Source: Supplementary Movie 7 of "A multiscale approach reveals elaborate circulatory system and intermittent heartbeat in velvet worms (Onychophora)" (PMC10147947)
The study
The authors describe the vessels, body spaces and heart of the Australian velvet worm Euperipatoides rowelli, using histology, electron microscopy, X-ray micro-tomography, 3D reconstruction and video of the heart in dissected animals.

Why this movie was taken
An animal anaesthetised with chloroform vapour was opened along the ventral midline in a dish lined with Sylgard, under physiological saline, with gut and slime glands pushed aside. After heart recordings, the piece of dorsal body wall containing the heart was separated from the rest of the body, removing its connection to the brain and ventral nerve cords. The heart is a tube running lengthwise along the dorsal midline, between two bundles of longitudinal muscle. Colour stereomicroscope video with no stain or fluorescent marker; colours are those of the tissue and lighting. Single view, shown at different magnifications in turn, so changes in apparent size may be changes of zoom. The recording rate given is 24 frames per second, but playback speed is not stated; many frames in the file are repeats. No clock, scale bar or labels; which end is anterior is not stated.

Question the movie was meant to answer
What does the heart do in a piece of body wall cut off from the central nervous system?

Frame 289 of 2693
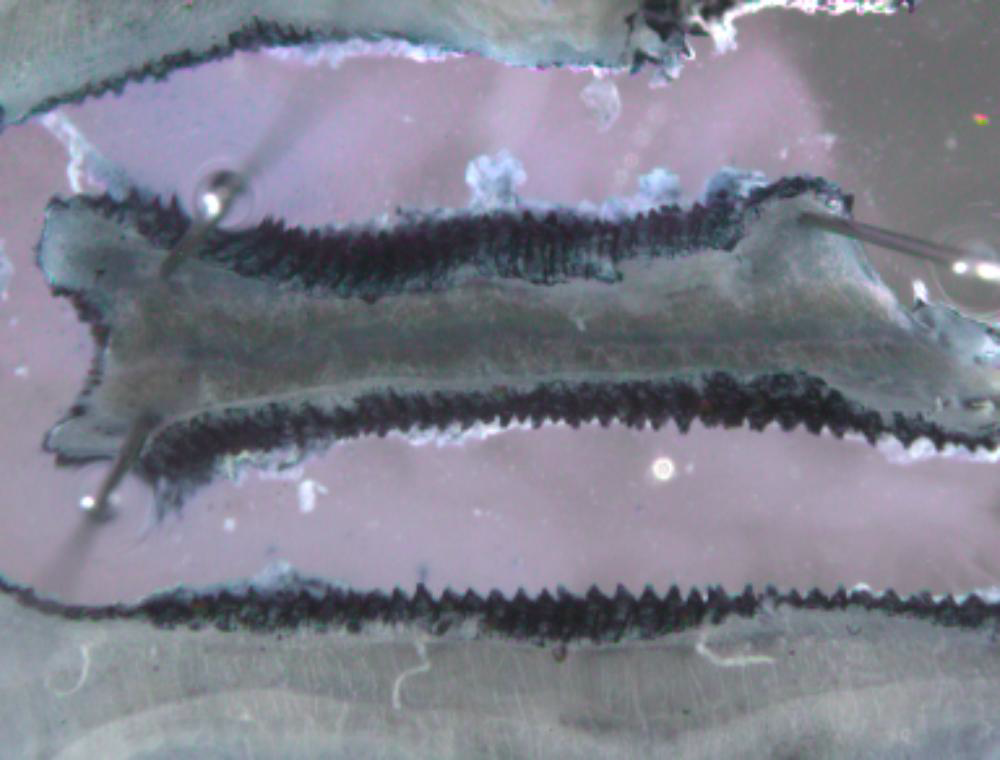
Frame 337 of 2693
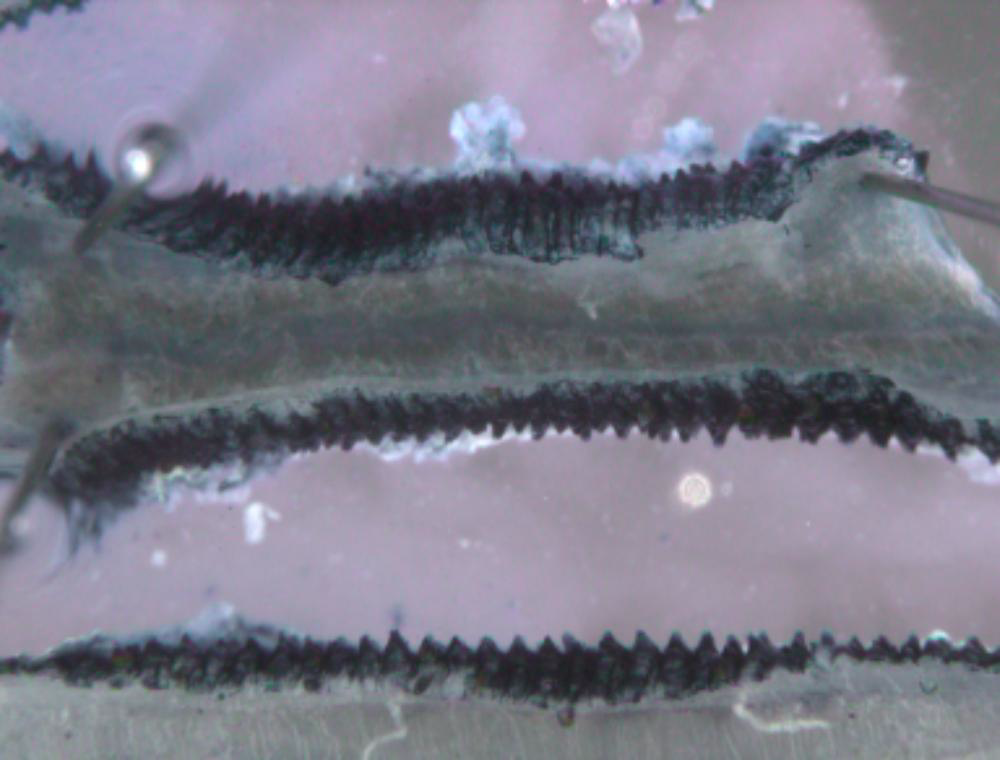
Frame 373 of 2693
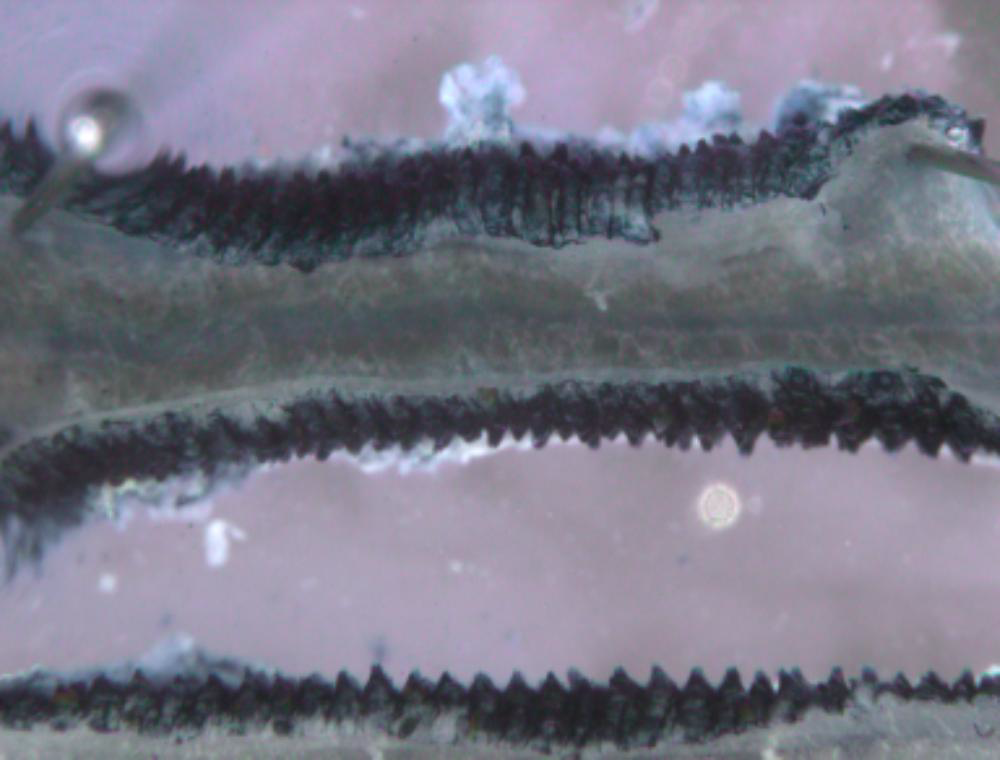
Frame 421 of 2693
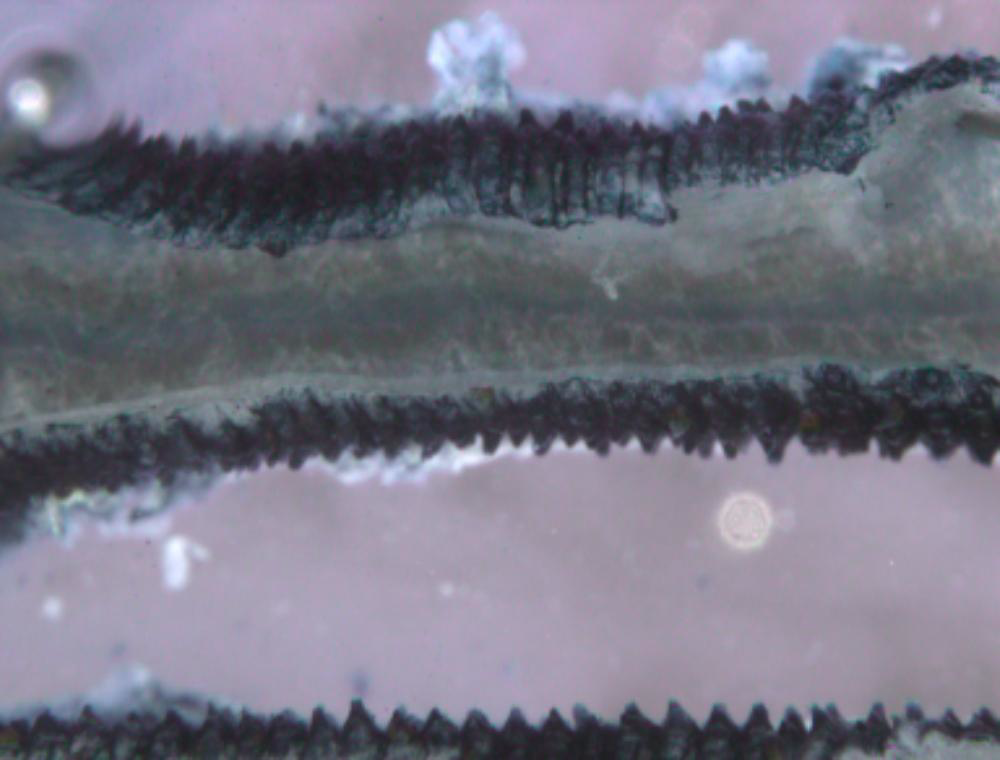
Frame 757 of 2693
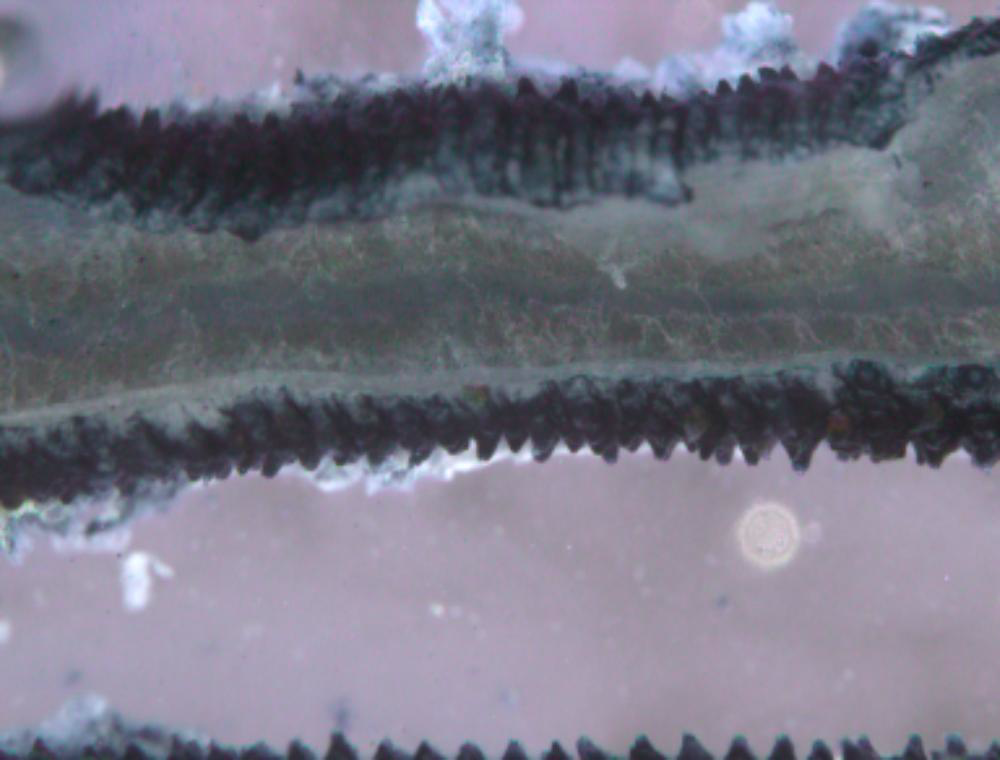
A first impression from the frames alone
The longest pauses of the isolated heart coincide with camera zooms, so part of the reported irregularity could be missed beats or a response to disturbance. By the onsets in the notes, gaps containing substantial zooming last about 375, 225, 305 and 405 frames. The other six last about 200, 205, 155, 230, 130 and 270. The three longest gaps all contain zooms. If one beat is missing near the middle of the two longest gaps, it would fall near frames 418 and 1928, when magnification is changing or about to change, and the halved gaps (about 190 and 200 frames) would match the steady-view gaps. A beat moves the bundles by only a few per cent, so zoom could mask it. Alternatively, touching the microscope, vibration or a light change could inhibit a local pacemaker. Against this, the notes see no beat after correcting for enlargement, the 305-frame gap has a long steady rest, long gaps are more likely to contain a zoom by chance, and the sample is ten gaps. Even at steady view, gaps still vary about twofold (130 to 270 frames).

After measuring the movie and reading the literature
No heartbeats hidden behind the camera zooms
After the camera zoom is removed from the images, no full heartbeat is hidden in the three longest pauses of one velvet worm heart cut off from the brain and nerve cords; why those pauses are long, and whether handling the microscope lengthened them, could not be tested.

First, what could not be tested: whether disturbance lengthens the pauses. That needs fixed-view film with deliberate taps or light steps. The evidence is one strip and ten gaps.

A heart tube cut away from the brain and nerve cords keeps beating in this movie, unevenly. The first reader saw that the longest pauses coincide with camera zooms and asked whether beats had been overlooked or the heart held back by disturbance.

The coincidence is there. Eleven beats are separated by 135 to 400 frames, and 3 of the 3 longest gaps contain zooming.

The missed-beat idea fails. I registered each frame to a still reference, removing shift, rotation and magnification, and measured the remaining movement of the muscle bundles. Both beats that run during zooms stand out (2 of 2). Artificial full beats were recovered at both predicted places and in 34 of 34 frames sampled through the three long gaps, including a blurred stretch. The real signal there stays below 0.06 of a beat, except one bump of 0.12 at frame 556 during blur; a beat of one-third size would add about 0.2. So no full beat is hidden in 3 of 3 long gaps. Very small twitches, slow tone changes, or beats outside the view remain possible.

The disturbance idea survives. Gaps with zooms average 326 frames against 200 without (p 0.039), and the amount of zooming tracks gap length (p 0.014-0.038); these tests were chosen after seeing the data. None of the 6 zoom-free gaps exceeds 270. On the other side, long gaps catch more zooms, and a zoom in all three longest arises in about one shuffle in five. One beat begins 36 frames into a zoom, and a beat follows 20 frames after a whole-field shift. Waits of 146-176 frames after the last zoom are ordinary.

Contraction time hardly changes (half-width 35-39 frames in 8 of 8 beats at higher magnification) while rest varies; zoom-free gaps alone vary twofold, and fixed-view Movie 2 is also uneven, though without a long pause. The source paper, the nearest I opened, reports breaks of 3.4 +/- 2.1 s in the opened animal; for the strip, the text and supplements I read say only that it keeps contracting. Denervated fly hearts also show variable rest. That the strip's long gaps are the same breaks is inference; the gaps form a continuum, and unknown playback speed prevents a rate comparison.

Verdict: coincidence confirmed, missed full beats refuted, cause open; mainly a cleared doubt about the movie.

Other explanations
(a) Full beats missed because of zoom: under 2%; came out against in checks. Twitches under about 0.15 of a beat, or beats outside the visible field at high zoom, are not excluded. (b) Disturbance (vibration, light) delays or resets the pacemaker: about 30%. The deciding test, fixed view with deliberate taps or light steps, cannot be run on these files. For: p 0.014-0.039 above; next beat 161, 176, 146 frames after the last zoom. Against: a beat starts 36 frames into one zoom; these waits are near the mean wait from a random moment (139 +/- 94); after the whole-field shift at 511-586 a beat follows in 20 frames, and that at 1071-1160 contains one. Screen brightness falls with zoom; light at the tissue is unknown. (c) Cuts or uneven playback: about 3%; half-width constant, zooms continuous, and a cut shortens a gap.

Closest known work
PMC10147947 (opened; source and nearest): intermittent heartbeat in the same species, in the opened animal. PMC5459509 (passages opened): denervated semi-intact fly hearts beat with an endogenous rhythm and more variable diastolic intervals; different animal, much faster. PMC11213956 (passages opened): semi-isolated bee heart slowed or arrested by an insecticide; only loosely related. Sundara Rajulu & Singh 1969 and Hertel et al. 2002 not opened, known through the source paper and review file; according to these authors, no intermittent beat was detected. Left as new: interval timing for the one isolated strip, with the zoom artefact excluded.

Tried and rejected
Raw frame difference cannot see beats during zooms. Fixed-view tile tracking covers steady stretches only. First background registrations stopped between calls and were rerun with checkpoints. Automatic onset and width for the 236 beat failed from baseline drift; onset read from the extended trace. Playback rate unknown, so no beats per minute claimed. Searches gave no direct test of light or mechanical effects. My first version gave the disturbance rival 20% and the novel reading 40%; both changed after re-reading the association tests.

